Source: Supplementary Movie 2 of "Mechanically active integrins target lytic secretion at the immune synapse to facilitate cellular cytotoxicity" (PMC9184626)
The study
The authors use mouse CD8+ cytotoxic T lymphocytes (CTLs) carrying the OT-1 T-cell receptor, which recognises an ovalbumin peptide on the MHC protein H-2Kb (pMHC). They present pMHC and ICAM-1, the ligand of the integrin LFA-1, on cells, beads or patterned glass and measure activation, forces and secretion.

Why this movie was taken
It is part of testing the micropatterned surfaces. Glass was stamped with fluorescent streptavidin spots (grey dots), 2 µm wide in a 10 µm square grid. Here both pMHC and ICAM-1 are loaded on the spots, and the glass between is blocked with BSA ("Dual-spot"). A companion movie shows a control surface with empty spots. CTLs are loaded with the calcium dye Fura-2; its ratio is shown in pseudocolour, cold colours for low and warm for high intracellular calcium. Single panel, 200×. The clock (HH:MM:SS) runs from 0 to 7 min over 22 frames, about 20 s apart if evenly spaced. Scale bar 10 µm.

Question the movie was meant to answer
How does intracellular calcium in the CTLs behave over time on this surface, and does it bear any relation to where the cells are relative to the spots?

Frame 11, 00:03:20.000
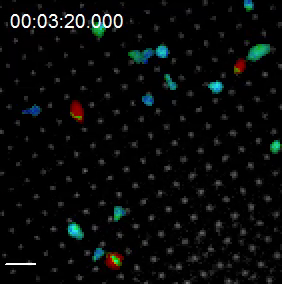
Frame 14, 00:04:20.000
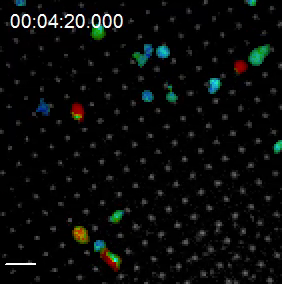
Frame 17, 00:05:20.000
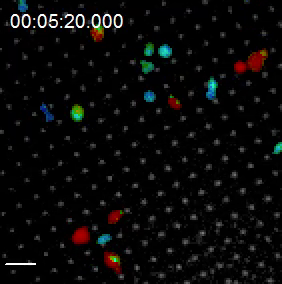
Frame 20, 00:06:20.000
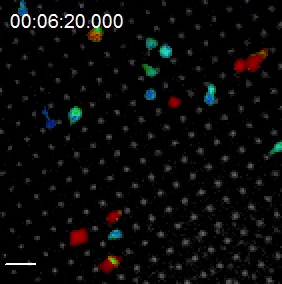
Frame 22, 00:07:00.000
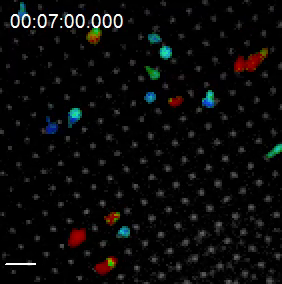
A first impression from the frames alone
A CTL shuts down its calcium signal without leaving its spot, then changes shape. After more than three minutes at a high Fura-2 ratio, this cell falls stepwise from about 4:20-4:40 to a low ratio by 7:00, with its body still over the inferred spot. The notes cover the calcium loss. In addition, the cell shortens and rounds as the ratio falls (about 4:40-5:40), then grows a narrow lower extension (6:20-7:00). The order is calcium loss first, polarised shape second, which could be the start of disengagement and a return to crawling. From other work, high calcium favours T-cell stopping, so its loss could release the arrest. The cause is inferred: weaker TCR output, Orai1 inactivation, faster clearance, or a contact lost beneath a stationary cell. It is one cell, and the movie ends before any departure.

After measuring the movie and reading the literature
A killer T cell's calcium signal ends early
One of eight responding killer T cells let its calcium signal fall back to near its starting level while its outline stayed over the same antigen spot; it had already shortened and rounded while calcium was high, and only a turn and a small tail came after the fall began.

Contact beneath the cell, raw dye channels and any later departure cannot be tested in this movie, and the shape sequence rests on one cell.

The first reader saw a cytotoxic T cell (CTL) switch off calcium while over its antigen spot, and read later rounding and a new extension as following calcium loss.

The fall is real in 1 of 8 responders. The colour goes from the red end at 3:40 to near its starting blue-cyan at 7:00, smoothly and in both halves. Brightness is kept, the field does not drift, and other cells rise meanwhile. A lattice fitted to visible spots puts a hidden spot inside the outline throughout. One other responder eases partly; six do not fall in the 1-4.3 min they can be followed.

The stated order is half wrong. The cell was longest at calcium onset and had lost about 78% of its eventual length loss by 4:20, mostly while the unclipped lower half was still rising. Rounding thus belongs to the signalling phase, as older work cited in PMC4956410 would suggest, although only 4 of 7 evaluable responders shorten after onset. What follows the fall is a turn of about 45 degrees, a tail from about 5:30 and a small shift. The final aspect only matches the pre-signal one, and re-elongation is weak at the strictest threshold.

I favour a signal that ended early, with partial repolarisation. Its cause is untested. The main rival is contact lost beneath a still outline. A version in which the cell lost a second spot looked possible, but 6 of 6 other unmerged responders fired without one. An oscillation trough cannot be excluded. That calcium loss releases arrest is untested, and chelation in naive CD4 cells kept synapses symmetric.

The paper says flux occurred only during spot contact. My overlap count agrees (70 of 70 high cell-frames) but is not beyond chance (p=0.09). Supplementary Fig. 6c prints this very cell, arrowed at onset and blue at 7:00, without comment. Supplementary Fig. 5c shows a sustained field average on uniform surfaces, which hides single cells. The control surface shows no comparable signal.

The nearest opened paper, PMC7049817, describes round synapses polarising before movement; PMC7614748 describes self-limited CTL signalling. What is left is the timing in one CTL, a truncated new case of a known kind that needs longer recordings with contact imaging.

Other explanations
1. Contact lost beneath a still outline (about 30%). For: a widefield outline does not report adhesion; authors say flux occurs only during spot contact; in the partly falling 'top' cell the spot's depth inside the outline drops from 3.6 to 2.0 px as the signal eases. Against: depth does not drop in the cell at issue (4-5 px).
1b. Second-spot version (about 5%): its tip reached the edge of a second spot at f4-8 and was withdrawn by f9-12, before the fall. Test in other responders came out against: at onset 6 of 6 unmerged ones had their second-nearest spot 5.4-11.4 px outside the outline, and two (mid, small top-right) stayed high with it about 9-12 px away.
2. Trough of an oscillation (about 10%): no second rise seen, but the record is too short to exclude it.
3. Dye, bleaching, focus or display artefact (about 3%): against, constant brightness, no drift, other cells rising; raw channels unavailable.
4. Passing blue CTL (about 2% for the fall; undecided for tail direction): gap closes from 18.9 to 3.5 um and the tail points roughly at it; gap was 6.8-7.4 um when the fall began and they never touch.
5. Segmentation bias: four thresholds agree on shortening, but the late re-elongation is weak at the highest threshold. Red clipping hides any early fall in the upper half.

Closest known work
NEAREST OPENED: PMC7049817 (passages, 29, 33, 34). Same: T cells on anti-CD3/ICAM-1 round up, then elongate before moving. Differs: naive CD4, uniform surface; no single-cell calcium-to-break timing in the passages read; it says whether reduced calcium signalling in this transition underlies unresponsiveness 'remains to be investigated'. It cites Bohineust 2018 (PMC5940264, not openable, 37) as showing detachment with reduced TCR signalling; known here only through that citation.
PMC7614748 (opened, 25): CTL TCR ectocytosis ends signalling and initiates detachment from targets; no calcium-shape order seen.
PMC5775504 (opened, 24): calcium, arrest and spreading of naive CD8 T cells on stamped 10 um anti-CD3 spots, onset-aligned.
PMC3923750 (opened, 35): Fura-2 in CTLs; rises coincide with arrest, larger and longer in direct kills.
PMC5747518 (opened, 30): calcium signals coincide with pauses.
PMC4956410 (opened, 36): cites links of calcium to arrest and rounding.
LEFT AS NEW: only the timing in one CTL on a 2 um dual-ligand spot: shortening during the signal, turn and tail during its fall.

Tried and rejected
Dye loss and drift: rejected. Spot overlap as switch: 70 of 70 high cell-frames overlap a spot, but random lattice shifts give a mean of 66% and match 100% in 9% of trials (p=0.09), so spot dependence is not established here; overlap also does not change during the fall. Second-spot contact: against, 6 of 6. General shortening after onset: 4 of 7, not a rule. Merged outlines: bottom cell f12-16 and top-right pair from f15 unusable for shape. A guessed figure name failed (13). All 10 searches used (16-18, 21-23, 27, 28, 31, 32).

